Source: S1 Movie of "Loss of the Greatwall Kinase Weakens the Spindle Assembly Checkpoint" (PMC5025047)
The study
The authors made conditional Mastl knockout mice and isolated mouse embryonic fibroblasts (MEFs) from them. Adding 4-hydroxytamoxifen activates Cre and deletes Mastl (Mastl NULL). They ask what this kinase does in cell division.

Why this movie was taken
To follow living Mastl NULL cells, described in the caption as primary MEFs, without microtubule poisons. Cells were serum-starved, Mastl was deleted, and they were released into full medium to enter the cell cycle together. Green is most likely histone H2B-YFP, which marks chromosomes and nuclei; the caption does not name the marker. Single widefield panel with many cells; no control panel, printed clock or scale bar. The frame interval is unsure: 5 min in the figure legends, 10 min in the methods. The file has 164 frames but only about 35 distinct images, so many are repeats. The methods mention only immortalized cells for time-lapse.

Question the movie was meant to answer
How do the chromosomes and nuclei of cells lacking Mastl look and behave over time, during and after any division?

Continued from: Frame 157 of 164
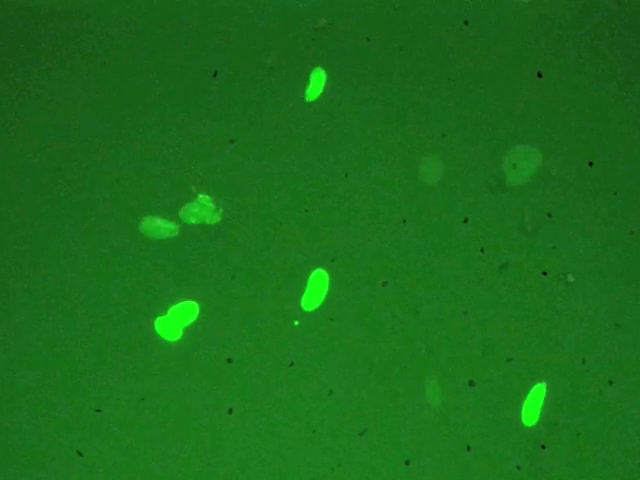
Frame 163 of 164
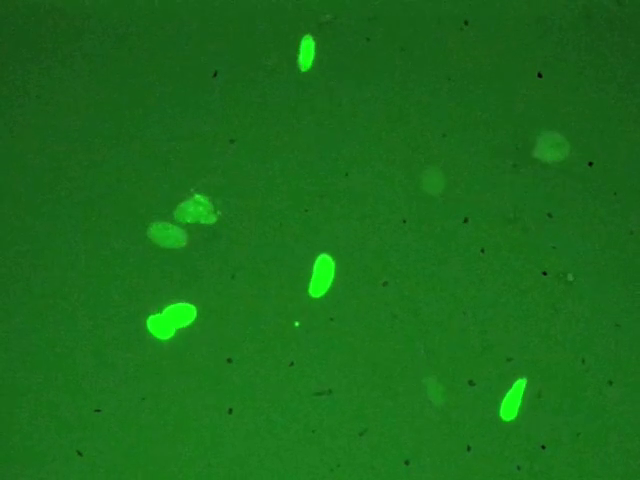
The fibroblast that probably left mitosis undivided keeps a single misshapen nucleus: its chromatin stays decondensed, with bright patches, a ragged edge and small fragments. It neither recondenses nor breaks up, which further favours failed mitosis over apoptosis, though a crumpled interphase nucleus is not excluded. The oval nucleus beside it slides closer and looks like a neighbour in interphase.

The micronucleus barely moves while its main nucleus advances, roughly doubling their gap; it probably lags in the cell's tail, as before. The older pair turns together and stays in contact, as expected of one binucleate cell. Other nuclei migrate, and one tapers at one end, probably under cytoskeletal tension.

Across the movie, one division separated cleanly, while two probable divisions left bridged chromatin that came back together. This fits Mastl protecting Cdk1 phosphates until chromosomes are ready to separate, but without a control or proof of deletion in each cell, the movie cannot establish that cause.

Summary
Cdk1 phosphorylates proteins to drive mitosis, and PP2A-B55 removes those phosphates; in other work, Mastl restrains the phosphatase until exit. These fibroblasts crawl throughout, their interphase nuclei reversibly stretching and rounding, probably under cytoskeletal force. Times are frame numbers, because the interval is uncertain and the file holds only 29 distinct images.

By frame 34 one cell condenses its chromatin; by frame 40 a bridge joins two masses, which come back together by frame 58 and stay joined until the cell leaves view. A second cell separates its chromosomes cleanly at frame 52, and its daughters crawl apart by frame 75. A third, probably dividing, shows a bridge and fragments at frames 99–110, then touching masses from 116. Two more cells probably leave mitosis undivided: one condenses to about half its area at frames 81–87, gains a separate micronucleus and regrows as one nucleus, while the other collapses its chromatin at 145 and reopens it as a ragged nucleus at 151–163. The paired nuclei present at the start never divide, and one cell that enters the field already carries a probable micronucleus.

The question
The movie answers this partly. It shows that chromosomes can condense and nuclei re-form, but separation often fails: bridged masses rejoin (frames 40–58 and 99–116), and two cells probably exit mitosis without separating their chromosomes (81–99 and 145–163). The resulting nuclei are paired, lobed or ragged, with small fragments or micronuclei nearby. In other work, Mastl NULL MEFs likewise gain micronuclei and multilobed nuclei, with bridges reported, and the same group also finds more chromosome breaks (PMC7605441). One division is clean (52–75), so failure is not inevitable, unless that cell retained Mastl.

The movie does not clearly show alignment: no definite metaphase plate is seen, and distinct images are too sparse to time anaphase. The companion movie of immortalized Mastl NULL MEFs does show plate-like chromatin before failed separation, so plates may simply have been missed here. Without a control, membrane marker or proof of deletion in each cell, the movie cannot establish that Mastl loss caused these faults, whether through early phosphate loss or broken DNA, or when cytokinesis failed.

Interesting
1. *Bridging and reporter level.* The clean division occurs in one of the dimmest cells, while both bridged cells are bright. High histone reporter expression or light damage could worsen segregation, or residual Mastl could rescue the dim cell. Against the reporter idea, a very bright cell in the companion movie separates into two nuclei, leaving small fragments, while a much dimmer one splits and rejoins. Confidence is very low. Test by scoring bridges against reporter level and Mastl staining, with control cells and lower light.

2. *A micronucleus trailing its nucleus.* The spot lags at frames 122–128, catches up at 134 and lags again by 163. It probably lies in the same cell, weakly coupled to the force moving the main nucleus. Confidence in shared cell identity is moderate. Test with membrane, lamin and LINC-complex markers.

3. *Paired nuclei that part and rejoin.* The older pair shows a gap at frame 122, then presses together again by 134. Motors or shared centrosomes may hold two nuclei near each other in one cell. Binucleate identity is moderately likely, the mechanism a guess. Test with membrane and centrosome labels, and dynein inhibition.

